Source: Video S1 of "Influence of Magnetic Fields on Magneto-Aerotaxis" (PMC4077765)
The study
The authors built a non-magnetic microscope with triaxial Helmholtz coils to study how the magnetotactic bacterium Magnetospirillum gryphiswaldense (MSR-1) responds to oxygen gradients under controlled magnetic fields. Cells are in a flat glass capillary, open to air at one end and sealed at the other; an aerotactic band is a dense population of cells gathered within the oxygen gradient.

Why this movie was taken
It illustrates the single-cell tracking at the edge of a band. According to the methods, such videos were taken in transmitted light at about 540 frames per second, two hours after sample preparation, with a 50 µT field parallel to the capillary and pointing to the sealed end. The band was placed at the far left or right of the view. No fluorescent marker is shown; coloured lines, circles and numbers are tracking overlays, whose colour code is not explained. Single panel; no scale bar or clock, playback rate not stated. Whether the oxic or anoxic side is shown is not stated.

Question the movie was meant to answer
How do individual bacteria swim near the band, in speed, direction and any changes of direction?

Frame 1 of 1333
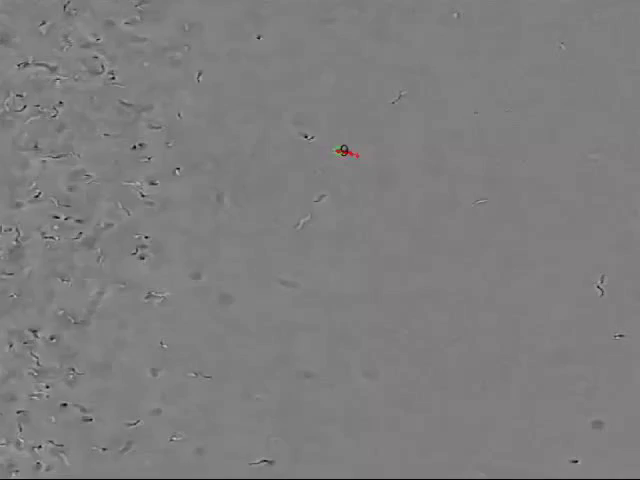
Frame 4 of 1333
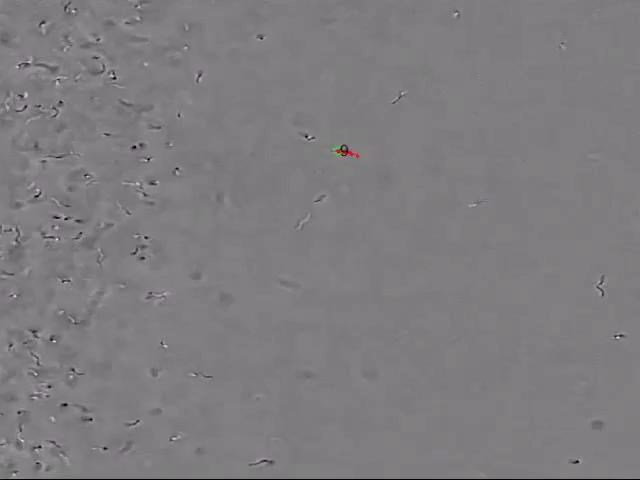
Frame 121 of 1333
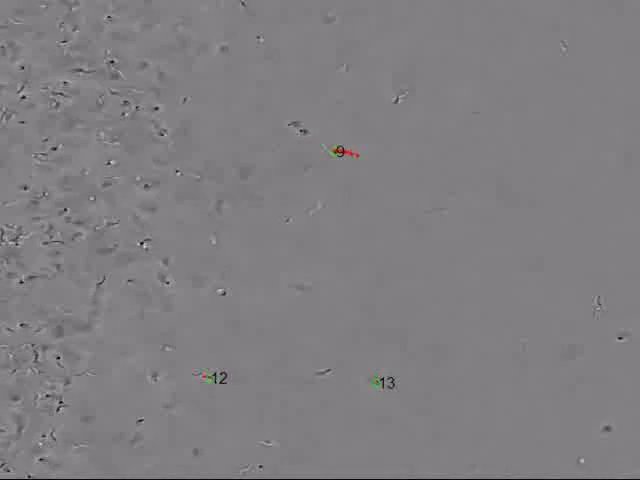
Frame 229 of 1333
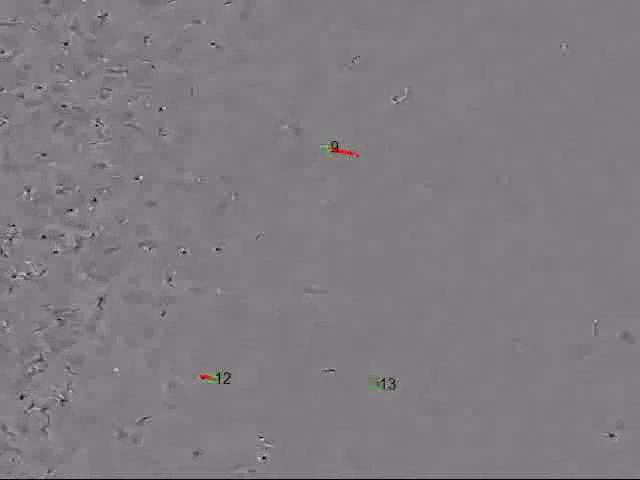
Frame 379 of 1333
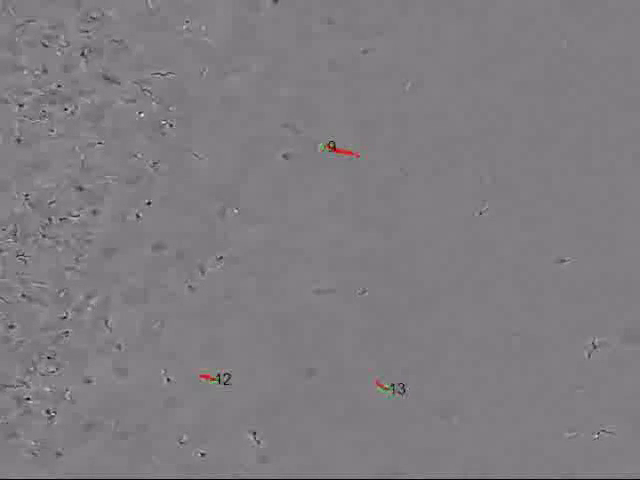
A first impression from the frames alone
Several widely separated cells move across the field axis the same way at similar pace, while neighbours do not. Seen: comparing contact-sheet positions, these cells shift toward the same side of the capillary at roughly similar crosswise rates, some for hundreds of frames. Meanwhile 9, 12, 16 and an oblique body beyond cell 9 do not share the motion. A similar crosswise speed far apart is hard to explain by independent swimming alone. Inference: a flow layer confined to some depths, perhaps with return flow at another depth that would also help explain opposite movers, or a weakly magnetic subpopulation sharing a heading. This is broader than the local drift suggested in the notes, and it would bias tracked speeds.

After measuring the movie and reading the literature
Sideways-moving bacteria go both ways across the field
Some of these magnetic bacteria do travel sideways across the magnetic field, but they go both ways (16 of 29 tracks one way, 13 the other), so they do not form a stream, and independent swimming is the likeliest though not fully proven cause.

Magnetospirillum cells are expected to swim along the field, here roughly the image horizontal. The first reader saw several cells crossing it the same way at similar pace and suspected a flow layer or a weakly magnetic group with a shared heading.

The crosswise movers are real. Cells 14 and 18, an untracked long helical body, a cell at the band edge and a neighbour of 14 all move down the image. Sampled whole-image shifts are zero vertically.

A direction shared across the field of view is not. Right of the band, 29 of 58 tracks are crosswise, 16 down and 13 up, with down speeds of 0.14-0.62 px per stored frame. Kymographs show rising tracks that the contact sheets hide, and cell 16 rises within tens of pixels of descending bodies. The first reader's own refutation, opposite movers and scattered speeds, is largely met. Two results lean the other way: one region is one-sided, 11 windows to 0, and pairs within 60 px agree weakly (p=0.04, uncorrected).

Whether each crosswise cell swims is less settled. A swimmer should point along its path. Lengthwise tracks do (median mismatch 6 degrees, 23 of 24 under 30), but crosswise tracks agree only in part (median 32 degrees, 12 of 25 under 30). Image strips show why the measure is weak: several of these cells are round, tilted or passing through focus, or overlap a neighbour. Where the body is clear it is steep and roughly along the path: the long body, the band-edge cell and one other going down, two going up, and cell 14 as its label disappears. That reading was by eye and not blinded. Horizontal bodies show no sideways drift (-0.007 +/- 0.017, n=16), and an artificial flow of 0.1 would have been detected in the elongated tracks. Flow common to the imaged layer is therefore excluded; flow at another depth is not, because depth was not measured and no beads or field-off movie exists.

The simplest account is independent swimming at large angles to a weak field. The paper reports only 68% of velocities along the field. The nearest paper opened, on AMB-1, finds partial alignment and zero mean sideways motion, and others state that alignment at Earth-like field is incomplete. With that AMB-1 study's drag and moment, turning takes about 2 s, close to this movie's length (inference). Figures 1-5 show no single-cell headings. What is new is only this movie's up/down count, so interest is low.

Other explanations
(1) Depth-confined flow, with return flow elsewhere: about 9%. For: one local cluster of down-movers (11:0 windows); 13 of 25 crosswise tracks have an axis 30 deg or more off their path; depth unmeasured. Against: up- and down-movers within tens of px; 14 and its neighbour diverge horizontally; steep bodies in 5 crosswise cells plus 14; no drift of horizontal bodies.
(2) Weakly magnetic subpopulation sharing one heading: about 3%; 13 of 29 go the other way. Weakly magnetic cells with no shared heading remain possible and untested.
(3) Short-range hydrodynamic coupling: about 4%; p=0.04 at 60 px, uncorrected.
(4) Crosswise motion partly from tilted cells swimming through focus, whose image centre shifts: about 4% as the main cause, but likely contributes in some round-image tracks.
(5) Stage drift: rejected; vertical shift zero in the sampled pairs.
(6) Label artefact: rejected; unlabelled bodies move too.

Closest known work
Nearest: PMC3861366 (opened, passages). M. magneticum AMB-1: alignment is partial, and mean sideways component is zero at all fields, the same result as here. Differs: other species, mostly mT fields, no band in the passages read.
PMC4077765 (source, opened): same cells, 68% along the field; no test of sidedness.
PMC12045620 (opened, passages): alignment at Earth-like field considerably below 100%; obstacle channels.
PMC6941824 (opened, passages): so weak a field does not give perfect alignment; mainly simulation.
PMC13154873 (opened, passages): MSR-1 band polarity; no crosswise swimmers in passages read.
PMC9365388, PMC5472611, PMC12440351: search results only.
Left as new: only the per-track up/down count for this one movie.

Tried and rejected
- My first draft said crosswise cells point along their path on the strength of 22 tracks; splitting crosswise from lengthwise did not support that as a general statement, so it is narrowed to the cells seen.
- Pair correlation first gave p=0.013 but let fragments of one cell pair with each other; requiring overlap gave p=0.04.
- Headings random to the field (order -0.02 +/- 0.095) is not pressed: elongated tracks are mostly lengthwise (17 of 22) and body axes favour the horizontal (0.53).
- A V-shaped path near x 210, y 298 looked like a crosswise reversal, but cells meet there and identity is not secure.
- Rotation peaks: the long body gives 16-17 Hz, but many tracks peak at 5-8 Hz beside my 5 Hz cut-off; not used as evidence of swimming.
- 18 becomes too faint to read after its label goes.

